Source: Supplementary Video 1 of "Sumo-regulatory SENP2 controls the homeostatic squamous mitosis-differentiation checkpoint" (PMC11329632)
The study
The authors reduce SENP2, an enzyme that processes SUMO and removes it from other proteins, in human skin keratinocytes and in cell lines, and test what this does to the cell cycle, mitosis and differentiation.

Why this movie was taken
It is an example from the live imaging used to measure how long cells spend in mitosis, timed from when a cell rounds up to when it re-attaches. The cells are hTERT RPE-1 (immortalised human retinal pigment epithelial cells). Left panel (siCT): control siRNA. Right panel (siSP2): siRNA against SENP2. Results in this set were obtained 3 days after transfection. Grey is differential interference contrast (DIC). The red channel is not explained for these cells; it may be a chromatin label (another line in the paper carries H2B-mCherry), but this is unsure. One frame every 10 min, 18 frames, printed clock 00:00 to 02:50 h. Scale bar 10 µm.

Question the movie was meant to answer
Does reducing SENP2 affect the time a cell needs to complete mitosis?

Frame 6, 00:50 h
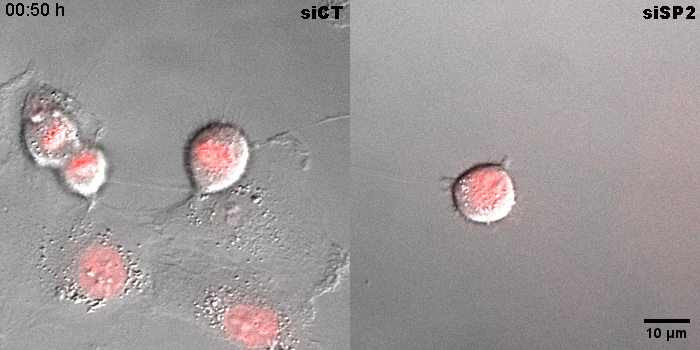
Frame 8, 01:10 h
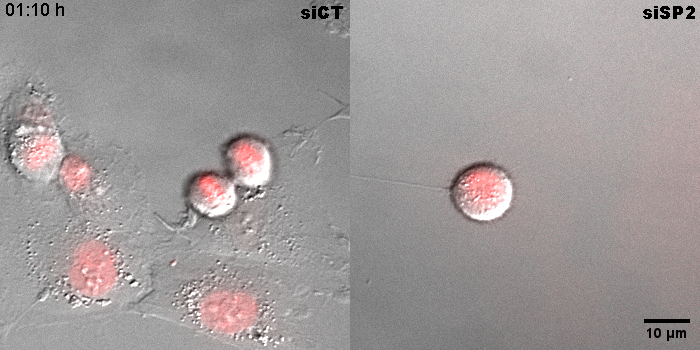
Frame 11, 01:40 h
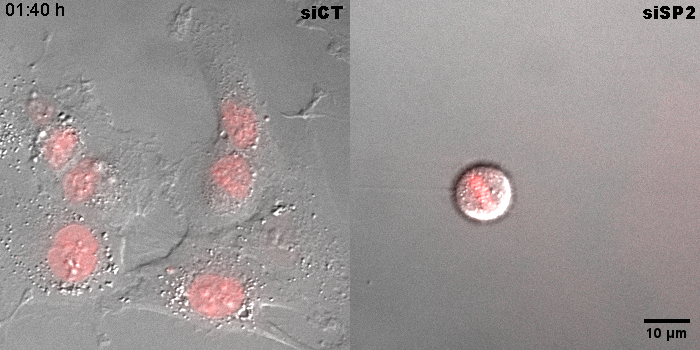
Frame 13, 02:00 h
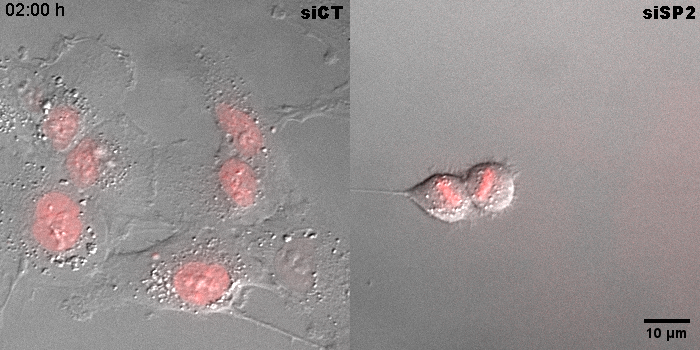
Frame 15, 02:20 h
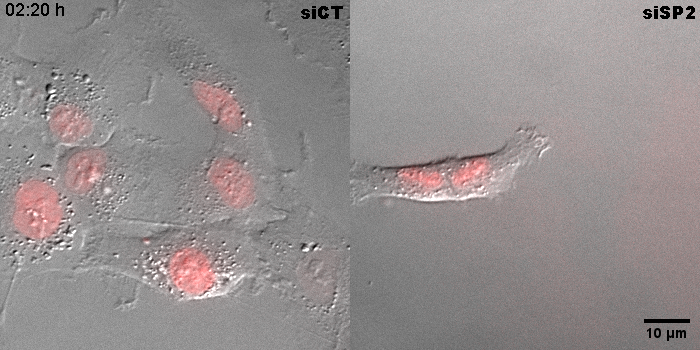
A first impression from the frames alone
Order of rounding and nuclear border loss looks reversed between conditions. Seen: in all three control entries the label becomes coarse and loses its smooth border while the cell is still tethered or elongated (left by 00:30, right at 00:40, lower cell by 02:40-02:50). The depleted cell is already spherical at 00:50 with a broad, nucleus-like patch that becomes a coarse mass only around 01:20. Inference: part of the long 'mitosis' may be a rounded late G2/prophase state rather than slow chromosome alignment. Two explanations compete: a SUMO-dependent nuclear step is late, or a poorly adherent isolated cell rounds early. Both would lengthen a rounding-based clock without a longer checkpoint phase. Granules over the round cell and 10-min sampling limit the reading.

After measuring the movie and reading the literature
One depleted cell rounds before its chromatin loosens
In the one SENP2-depleted cell filmed, the body becomes a ball up to 20 minutes before its DNA-like signal loosens by two of three usable measures, while three control cells loosen it before or as they round, but whether its nucleus really opened late was never tested.

The decisive tests cannot be run here: there is no envelope or import marker, only one SENP2-depleted cell, no matched density, and one frame per 10 min. One measure, label border width, does not support the claimed reversal.

When a cell enters mitosis its cortex rounds and its nucleus opens, normally within minutes of each other. The first reader proposed that the order flips after SENP2 depletion.

What is seen: the depleted cell is nearly round at frame 6 and fully round at frame 7. Its label outline loosens at frames 7-8, forms a bar at 10-11 and separates at 12. In 3 of 3 controls the outline loosens before rounding is complete, but only 1 of those 3 becomes nearly round on film; one divides without ever being a sphere and one is still spindle-shaped at the end. DIC granules over the nucleus rank the cells the same way. Against this, border width in the one control that rounds jumps only as it rounds, and in the depleted cell begins to widen at near-rounding. The reversal is therefore one or two frames, effectively 1 cell against 1, and depends on the measure.

The right panel is brighter and clips red. Brightening controls to match makes their outline seem to loosen earlier, even in nuclei that look intact, so clipping does not explain a late change; but the index is not specific to breakdown. Condensed chromatin in brightened controls also looks as broad as the depleted nucleus, so a broad patch does not show a closed nucleus.

What it means is untested. Rounding before breakdown is normal. The depleted cell is isolated and the controls are tethered. From label change to anaphase it takes 40-50 min (1 cell) against 20-30 min (2 controls), so about 10-30 of its roughly 40 extra minutes lie where chromosomes gather, in line with the paper's alignment defect (Fig. 5F).

A rounded prophase delay is not excluded. FOXM1 and cyclin A are nearly absent in a depleted RPE-1 blot, although those lanes are not among the quantified ones, and PLK1-inhibited cells are known to round long before the nucleus opens. Linking this to SENP2 is inference.

The paper timed mitosis from rounding to re-attachment and does not report this order. The caution that such a clock cannot separate prophase from prometaphase is fair. An import reporter at 1-min intervals in density-matched cells would settle the biology.

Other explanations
1. Rounded late-prophase state caused by SENP2 loss, nucleus still closed (about 18%). For: solidity and granule order in 1/1 depleted cell; FOXM1 and cyclin A nearly absent in one siSP2 RPE-1 blot (Fig. 4D); U2OS entry delay, more duplicated centrosomes, lower pH3 (Fig. 5D, E, B); PLK1-inhibited cells round 1-2 h before breakdown with an intact envelope. Against: n=1; no envelope marker; a gap of only 1-2 frames; border begins to widen at f6; granule ratio already 0.85-0.90 at f6-7; the FOXM1/cyclin A lanes are not among the quantified blots in Supplementary Fig. 8C.
2. Early prometaphase: envelope already gone at f6-7, chromosomes still in a nucleus-sized cloud (about 17%; may combine with the best explanation). For: border widening at f6-7, brightened controls as broad, Fig. 5F-G. Against: solidity falls clearly only at f8.
3. Display artefact alone (about 5%). For: 50-80% of nuclear-core pixels clip. Against: brightening controls moves the solidity fall earlier.

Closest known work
Nearest: PMC11962124 (opened). PLK1 inhibition delays HeLa, U2-OS and RPE1 cells in prolonged prophase; HeLa cells try to round 1-2 h before breakdown with an import-competent nucleus. Same: rounding ahead of breakdown. Differs: PLK1 drug, hours, partial and oscillating rounding, import reporter. Left as new: only the suggestion of such a state after SENP2 loss, from one cell, without an envelope marker.
PMC3763371 (opened): normal HeLa rounding begins about 6 min before breakdown; shows this order is ordinary.
PMC10791920 (opened, passages): RPE-1 rounding begins before nuclear permeabilisation; poorly adherent MDA-MB-468 are rounder already; supports the adhesion rival.
PMC5642542 (opened): SENP2 overexpression, mitosis bypass, polyploidy; no such timing.
PMC3474960 (opened): review; SENP2 at nuclear pores; no depletion timing.
PMC7265243 (abstract only): cyclin A loss in G2 prevents entry; no SENP2.

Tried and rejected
First half-maximum label area left clipped pixels as holes. Automatic DIC outlines failed or merged with neighbours in several controls; replaced by a polar rim trace (after a coding error), which fits round cells but trims protrusions. Radial haze as an envelope proxy dropped: segmentation failed at f6 and f8, no step elsewhere. Hull area dropped as a breakdown index: it misses a visible change in brightened controls. Solidity kept with a warning: it gives false early falls at matched brightness. Left control f1-2 border widths unreliable.

